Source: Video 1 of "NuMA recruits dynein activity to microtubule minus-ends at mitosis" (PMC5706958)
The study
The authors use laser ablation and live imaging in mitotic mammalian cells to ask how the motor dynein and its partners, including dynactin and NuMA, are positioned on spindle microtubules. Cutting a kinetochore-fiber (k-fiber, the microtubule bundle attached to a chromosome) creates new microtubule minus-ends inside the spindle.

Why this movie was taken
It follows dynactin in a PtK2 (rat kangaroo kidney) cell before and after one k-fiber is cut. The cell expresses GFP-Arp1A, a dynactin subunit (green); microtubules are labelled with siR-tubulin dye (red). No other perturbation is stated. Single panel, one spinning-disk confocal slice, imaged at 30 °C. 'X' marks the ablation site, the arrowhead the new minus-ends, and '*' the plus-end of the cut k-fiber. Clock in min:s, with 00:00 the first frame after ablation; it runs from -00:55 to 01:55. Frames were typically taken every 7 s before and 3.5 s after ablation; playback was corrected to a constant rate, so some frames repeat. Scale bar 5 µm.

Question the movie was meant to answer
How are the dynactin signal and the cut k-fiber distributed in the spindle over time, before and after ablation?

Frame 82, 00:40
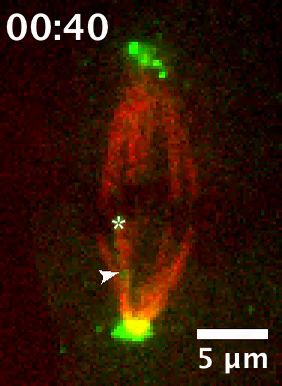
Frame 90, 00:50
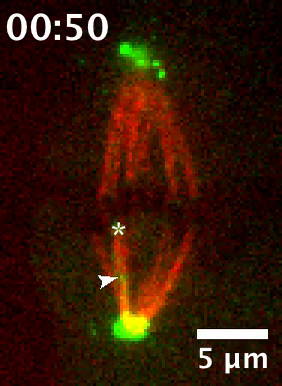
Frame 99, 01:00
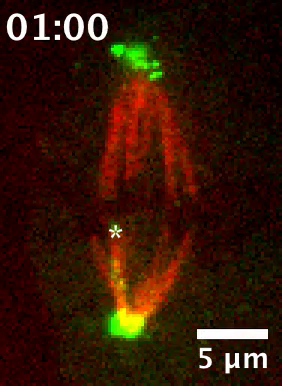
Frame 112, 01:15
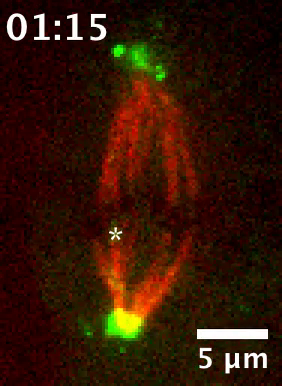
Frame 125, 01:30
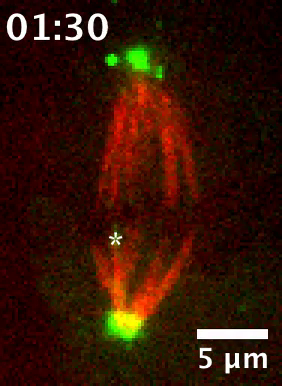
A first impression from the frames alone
Dynactin on the stub peaks when transport is ending, as several puncta over about 2 µm that become a streak and then fade. Seen: GFP-Arp1A is weak while the minus-ends move fastest (20-40 s). It is brightest at 55-70 s, when the plus-end has nearly stalled. It then forms several puncta, some well chromosome-ward of the last marked minus-ends, which merge into a streak and dim by 75 s. A fixed pool of motors on one tip would not predict this time course or spread. Inference: complexes may load in response to load or stall, sit on staggered minus-ends within the bundle, or travel along the fiber, perhaps shed from the kinetochore. Simple addition of the stub's signal to the normal near-pole signal is the plain alternative, and a focus change is another.

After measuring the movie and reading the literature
Dynactin brightens as a cut fibre rejoins pole
In one filmed cell, dynactin on a cut microtubule bundle looked brightest about a minute after the cut, probably mostly because the signal carried on the new ends had by then reached the region near the pole that already holds dynactin.

First, the limits. This is one cut in one cell. The tests that would decide the cause, namely more Arp1A cells, 3D imaging and photobleaching, cannot be run here, and my additive account fails part of its own check.

When a kinetochore fibre is cut, dynactin gathers on the new minus-ends and dynein hauls them to the pole. The first reader saw dynactin look strongest near the end of the haul. That brightening is real: stub signal is 10-15k at 21-40 s, 19-24.5k at 50-65 s, and 8-10k from 95 s, with an empty-line SD of 1.4k. It is local, since the right-hand fibre does not brighten and stub tubulin shows no step.

Two parts of the description weaken. Dynactin is not weak during fast motion; the minus-end window is already 55-60% of peak level at 21-40 s. And the jump at 50 s precedes the plus-end's slowing at 60 s. Against me, minus-end speed had already eased from about 4.9 to 3.2 µm/min, so a response to slowing is not excluded. Separate puncta are clear in one of five unique exposures.

The likeliest main cause is addition. Intact fibres already carry dynactin near the pole. Transported signal plus that profile predicts 10.7-12.6k at frames 90-108; 11.5-13.5k is observed. But a stricter baseline leaves a 5-35% excess, the whole-path sum leaves roughly 10-55%, and at 75-90 s the model predicts 12.6-13.6k when only 8.4-10.6k is seen. Late loss by dispersal, bleaching, tilt or focus must be invoked and was not separated. Continued recruitment may fill the excess: the source's mean of ten ablations is also highest near 50 s.

The extended shape is unexplained in detail. A second fibre joins the stub at the height of the late signal, and the streak's upper end shifts toward it by frames 108-116; yet frame 99's spots lie on the stub itself. Whether the second fibre was cut is unknown.

No dynactin replicate exists. One NuMA event plateaus in transport and lacks an arrival peak. CAMSAP1 and the NuMA-knockout movie were judged only by eye.

The nearest paper is the source itself, which prints the 01:05 frame and a kymograph and describes a plateau. What is left as new is a possible small overshoot and a streak in one event. I judge it probably ordinary, with an unresolved residual.

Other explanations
As main cause of the brightening (with 60% for addition, these total 100%):
1. Continued slow recruitment to minus-ends, about 20%. For: residual excess; the source mean of 10 Arp1A ablations is about 0.8-0.9 at 25-35 s, dips near 40 s and is about 1.1 at 50 s (Fig 1F). Against: wide SEM, a tracked-circle mean also includes near-pole signal, and addition covers most of the rise.
2. Load- or slowing-triggered loading, about 8%. For: minus-end speed eases as the signal rises. Against: the rise precedes the plus-end stall. One event at 5 s sampling cannot settle it.
3. Focus or tilt, about 7%. For: single slice; the two poles change brightness oppositely late in the movie. Against: steady stub tubulin, dimming right fibre.
4. Traffic along the lattice or from the kinetochore, about 3%. For: frame 99's upper spot. Against: no travelling spot seen by eye; not tracked, and sampling is coarse.
5. Display or repeated-frame artefact, about 2%. Repeats only duplicate exposures; stub green peaks near 165, not saturated.
As cause of the extended shape only: staggered minus-ends, or a second severed bundle converging, about 35%. For: a left tubulin fragment visible from frame 48, reaching the pole bundle by frames 84-90. Against: whether it was cut or moved into the slice is unknown, and frame 99's spots lie on the marked stub.

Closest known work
PMC5706958 (source, opened in passages) is the nearest: same movie, recruitment, transport and mean kinetics to about 55 s. Left as new: only a possible small overshoot and a streak after arrival, in 1 event, not discussed in the passages read.
PMC6635507 (opened, passages): IFT88 and NuMA enrichment at ablated k-fibre minus-ends and re-anchoring time; passages read do not report dynactin during re-anchoring.
PMC11812572 (opened, passages): NuMA gradually accumulates on uncapped or cut minus-ends in vitro and links dynein-dynactin to them; no k-fibre stall test in passages read.
PMC11623564 and PMC9398449: abstract openings only.
Elting et al. 2014, cited by the source for dynein pulling on cut ends, was not found by my searches, so overlap with it is unchecked.

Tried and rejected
The first kymograph display range was too narrow and was redone. Red normalisation against the pre-cut fibre was rejected because pre-cut red near the pole saturates at about 250. The arrowhead detector failed in Video 2, so the brightest spot was tracked, and it missed the end in the first three frames. A frame-wide brightness change was rejected using the right fibre and empty line. Waiting-for-stall was rejected as stated, but a response to gradual slowing is not excluded. The suggestion that frame 99's upper spot sits on the neighbouring fibre was not supported: it lies on the stub ridge.

